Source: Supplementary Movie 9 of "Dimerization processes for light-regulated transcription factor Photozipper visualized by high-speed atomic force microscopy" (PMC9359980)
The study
The authors use high-speed atomic force microscopy (HS-AFM) to image single molecules of Photozipper (PZ), a purified recombinant protein made from the alga Vaucheria frigida's blue-light-responsive transcription factor Aureochrome-1. PZ has a light-sensing LOV domain and a bZIP domain, and can exist as monomers or dimers. They compare dark and light conditions.

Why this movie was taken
It follows PZ at high magnification on a mica surface in buffer under continuous blue light (450 nm), as part of examining the monomer and dimer states of individual molecules over time. There are no cells and no fluorescent labels: the image is surface height, with brighter colour meaning higher. Single panel, 52.5 × 52.5 nm, 70 × 70 pixels (0.75 nm per pixel), 0.5 s per frame, played at real speed. Many frames in the file are repeats (about 13 distinct). Open and filled white arrowheads are drawn on some frames; the supplied text does not define them for this movie. No clock is visible in the frames supplied.

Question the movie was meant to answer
How do the position, size and association state of the marked PZ material behave over time under blue light?

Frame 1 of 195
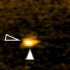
Photozipper (PZ) is a stripped-down aureochrome-1 in which a bZIP domain, made up of a DNA-contacting basic region and a leucine zipper, is followed by a blue-light sensor, the LOV domain. From other work, PZ is monomeric in the dark and forms a non-covalent dimer in blue light: the lit LOV core releases its A'α helix, which exposes a hydrophobic face where two PZ molecules can pair (PMC8184817). In a diatom relative, light also breaks a contact between LOV and the leucine zipper (PMC4721966). Pairing helps the factor grip its DNA target; here there is only protein on mica, so the movie can probe association but not transcription. Blue light shifts an equilibrium, so individual lit molecules may still meet and part.

PZ is now a single connected body, isolated on otherwise low, rough mica, with one tall compact summit and a lower tapering extension, about 15 nm end to end including tip broadening. It is most likely a dimer, because both arrowheads, probably one per partner, touch it. In the authors' companion recording of two PZ joining, the same pair of arrowheads follows the two partners, and the joined pair also reads as one compact body about 10 nm wide with a single summit. The summit probably holds the folded LOV cores and the extension may be bZIP, but this frame alone cannot rule out an elongated monomer.

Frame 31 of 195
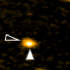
PZ stays anchored and undivided over these three scans, about 1 s, while its low periphery rearranges around a stable core. The tall summit shifts by no more than a nanometre or so, within the scan-to-scan jitter, so the compact folded part, probably LOV, is holding its place on the mica. The positively charged basic region could help grip this negatively charged surface.

The tapering extension shortens within one scan, and only a slight point remains on that side now, leaving the body about 12 nm long. That mobility fits a flexible bZIP segment better than a second folded LOV core, since basic regions are often poorly ordered without DNA. The change in background level may exaggerate the loss of low material. A faint patch beside the body is also gone, but it is too close to the background to call a departing partner.

One peak persists, so neither association nor separation is visible. A single summit does not argue against a dimer: in the authors' close-up of a PZ dimer, the two LOV cores sit only 2-3 nm apart and often merge into one peak, and this summit also reaches the top of the height scale.

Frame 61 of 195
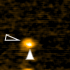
PZ is holding its ground while its low outer part fluctuates slightly, still with no association or dissociation visible over this roughly 1 s. The tall core stays within about a nanometre of its earlier place. A thin, very low extension reaches out again for one scan, bringing the body to about 14 nm, and is then gone, leaving a rounder body about 12 nm long. The swing is only 1-2 nm, but the background is similarly raised in both of those scans, so the last shortening is hard to blame on background level alone.

This return weakens the idea that the first shortening was a partner leaving. A flexible segment, probably bZIP, touching down on and lifting off the mica fits better, though the extension lies along the scan lines, so tip trailing may lengthen it.

The summit now sits off-centre, with a lower shoulder toward the open arrowhead. That shoulder could be a folded-back segment or the second, closely packed partner; without a second peak, neither is established. PZ also has a neighbour for the first time: a raised patch, possibly another PZ, has come in at the edge of the field about 18 nm away.

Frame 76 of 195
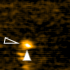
Another loosely held particle, possibly a further PZ, has probably come close to the anchored body without visibly joining it. In this single 0.5 s scan, low raised patches appear about 8-16 nm from PZ's summit, beside and beyond the filled arrowhead, which hides part of them. They are broken into short strips along the scan lines, as expected if one weakly adsorbed molecule slides or lifts between passes of the tip; several small fragments would look similar.

The newcomer is unlikely to be a partner shed by PZ, because the main body keeps its tall summit, shoulder and roughly 10-12 nm width. Diffusion from the patch at the field's edge in the previous scan is plausible. PZ's summit shifts only 1-2 nm, and low mica still separates the two, so this is proximity, not demonstrated dimerization.

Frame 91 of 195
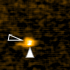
PZ has probably either taken up the visiting particle or been left alone by it. Within one 0.5 s scan, the low patches that lay 8-16 nm away vanish, while PZ gains a thin, low tail on the side where the nearest patch had been. The tail is continuous with the core and brings the whole body to about 17 nm. Capture would look like this, but PZ's own bZIP touching down again along a scan line would look much the same.

The core itself now hints at two parts: its highest region splits into two high points only about 2 nm apart. That is close to the 2-3 nm between the two LOV domains in the authors' close-up of a PZ dimer, so it may be the first sight of the two packed LOV cores, although a height jump between scan lines could also do it. Apart from the tail, the body remains roughly 10 by 8 nm, with no obvious second globule, so the split does not favour capture. PZ's summit again moves only about 2 nm, so it stays anchored. Whether the tail persists or grows a second peak should help separate these possibilities.

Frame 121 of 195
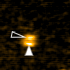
PZ now looks like two lobes held together, making a dimer more plausible than in any earlier scan. Over two scans, about 1 s, the single broad summit gives way to high points roughly 5 nm apart, one beside each arrowhead, wider than the 2 nm split seen before. The body first flattens and spreads, its footprint growing by about 40% while its top drops, with only shallow bumps along it; in the next scan two distinct peaks stand with a lower bridge between them. The lobe by the filled arrowhead strays 2-3 nm and returns. Two LOV cores would look like this if they swung apart from their 2-3 nm packed spacing while the molecules stay linked, perhaps through their zippers: loosening rather than dissociating.

Capture of the visitor looks less likely: the tail disappears without growing a second globule, and the new peak emerges inside the core, across the tail's direction. The larger footprint keeps capture possible. A separate particle also lay about 18 nm away for one scan and then left, though its identity is unknown. A monomer with LOV and bZIP spread apart, or vertical motion between scan lines, is also possible, since both peaks are flattened along those lines.

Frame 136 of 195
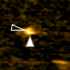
PZ's two lobes have probably closed up again, and the body has shifted across the mica, all within one 0.5 s scan. The 5 nm separation shrinks to two barely resolved high points about 2 nm apart, and the body contracts from roughly 9 by 9 nm to 9 by 6 nm although the background is higher. A tethered dimer repacking its LOV cores would do this, since 2-3 nm is their spacing in the authors' close-up of a PZ dimer. A monomer folding its extended bZIP back is less likely, and motion during the scan could also compress the body.

Dissociation is not shown: a low streak appears some 30 nm away, yet nothing links it to PZ, and it could be another arriving molecule. Faint low material flanks the core, perhaps flexible bZIP.

The body's centre moves about 7 nm, well beyond earlier jitter, so PZ is no longer anchored unless the stage drifted; probably its surface contacts slipped.

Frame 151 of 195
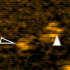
PZ has probably come apart: within one 0.5 s scan its tall compact body is replaced by two separate, lower bodies whose centres are about 24 nm apart, one beside each arrowhead. Neither sits where the old core was; one lies roughly 11 nm away and the other about 18 nm away in a different direction. A dimer whose LOV faces and zippers let go, releasing two monomers to slide over the mica, would do this; the movie does not show which contact failed first. The body by the filled arrowhead is broken into strips along the scan lines, so it is probably still moving, which also makes its height and size unreliable.

This favours the two-lobe dimer reading, with the lobes packed together in the last scan. One PZ moving while another arrived remains possible, although the particle at the far edge is still there. Separation under blue light is unlikely to mean a return to the dark state, which takes PZ and its variants roughly 6-12 minutes to half completion even without light (PMC8184817). Lit PZ more likely pairs reversibly, and the tip may have helped break the pair.

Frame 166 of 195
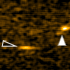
The two PZ bodies stay apart and drift farther from each other, so the separation now holds across two scans, as expected if a dimer has split into two independently diffusing monomers. Their centres go from about 24 to 33 nm apart, mostly because the one by the filled arrowhead moves roughly 9 nm outward while the other moves only about 3 nm.

The outer PZ has probably settled: its broad strips give way to one tall, compact peak, consistent with a folded LOV core, with a low patch about 6 nm away that could be its bZIP. The other PZ now appears on only a few scan lines, stretched to about 15 nm, so it probably touched the mica briefly or slid under the tip. Its size says little about its shape.

The particle at the far edge is gone. It could have joined or replaced the outer PZ, but that would require a jump of nearly 30 nm.

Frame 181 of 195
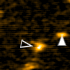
The two PZ bodies remain separate, now for a third scan, but both move back toward each other, as molecules wandering randomly over mica would. Their summits close from about 33 to 19 nm, mainly because the PZ by the open arrowhead shifts roughly 10 nm; the other moves about 5 nm. The earlier widening was therefore not a steady drift apart. Low mica still lies between them, so this is approach without visible re-pairing, even under continuous blue light.

The PZ by the open arrowhead has probably settled: its thin streak becomes a tall peak with a lower skirt, about 10 by 8 nm, perhaps LOV with bZIP spread around it. Its footprint, about 33 square nanometres, is a little below the 37-47 of the undivided body before it opened, in the direction expected for one partner. The margin is small, so footprint alone cannot count molecules. The other PZ looks lower and flatter, though its arrowhead hides part of it. Low material, possibly another PZ, appears about 16 nm away at the field's edge, so molecular exchange cannot be excluded.

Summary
Photozipper (PZ) couples a bZIP domain to a blue-light-sensing LOV domain. From other work, light exposes a pairing face on LOV, so PZ shifts from monomer toward non-covalent dimer and binds DNA more tightly (PMC8184817). This movie contains no DNA, so it tests association alone.

From 0 to about 3 s, PZ stays as one body, its tall core holding within 1-2 nm while a low extension, probably flexible bZIP, comes and goes. At 2.5 s another particle approaches, with no demonstrated binding. At 3 s the summit splits by about 2 nm, close to the LOV-LOV spacing in the authors' close-up of a PZ dimer. At 3.5-4 s the body flattens, spreads and shows two lobes about 5 nm apart, probably two LOV domains swinging apart. At 4.5 s these close to about 2 nm and the body shifts about 7 nm. By 5 s two lower bodies lie about 24 nm apart; they are 33 nm apart at 5.5 s and 19 nm at 6 s, without re-pairing. The best reading, and the one the authors' title for the movie gives, is a dimer splitting into two mobile monomers despite continuous blue light.

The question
The movie answers largely. Position: the marked PZ is nearly fixed until about 4 s, then shifts (frame 136), and the separated bodies move several nanometres per scan (frames 151-181). Size: the single body is roughly 12-17 nm long, varying mostly through its low extension, with a footprint of about 37-47 square nanometres that grows to about 65 when it opens; the settled body by the open arrowhead is about 33 at the end, and other late sizes are distorted by motion or hidden. Association: one body becomes two-lobed (frames 106-121), then two bodies that stay apart for three scans (frames 151, 166 and 181). Separation is clear; that both bodies came from the one dimer is inferred, because the split falls between 0.5 s scans, other particles appear at the edges, and identities are not tracked. Re-association is not seen.

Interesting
1. PZ opens, compacts and slips just before separating (4-5 s). Loss of surface grip may accompany release of the LOV and zipper contacts, or the tip may cause both. Confidence is low. Faster scans, varied tapping force and a covalently linked dimer would test this.

2. PZ's low extension appears and vanishes beside a steady core. It could be disordered bZIP sampling the mica, perhaps searching for partners or DNA. Confidence is low to moderate, because most swings are only a few nanometres and tip trailing runs in the same direction. Rotating the scan axis, deleting bZIP or adding target DNA would help.

3. Partners separate within 0.5 s under continuous blue light, whereas PZ and its variants take roughly 6-12 minutes to half-recover to the dark state (PMC8184817), so lit pairing is probably dynamic. Footprint is only a rough guide to dimer state: in the authors' companion recording of two PZ joining, the bodies are mostly smaller before joining than after, but here one settled monomer comes close to the smallest views of the dimer. Confidence is moderate for both. Measuring lifetimes and volumes over many molecules, in dark and light, with light-insensitive LOV and zipper mutants, would test both.

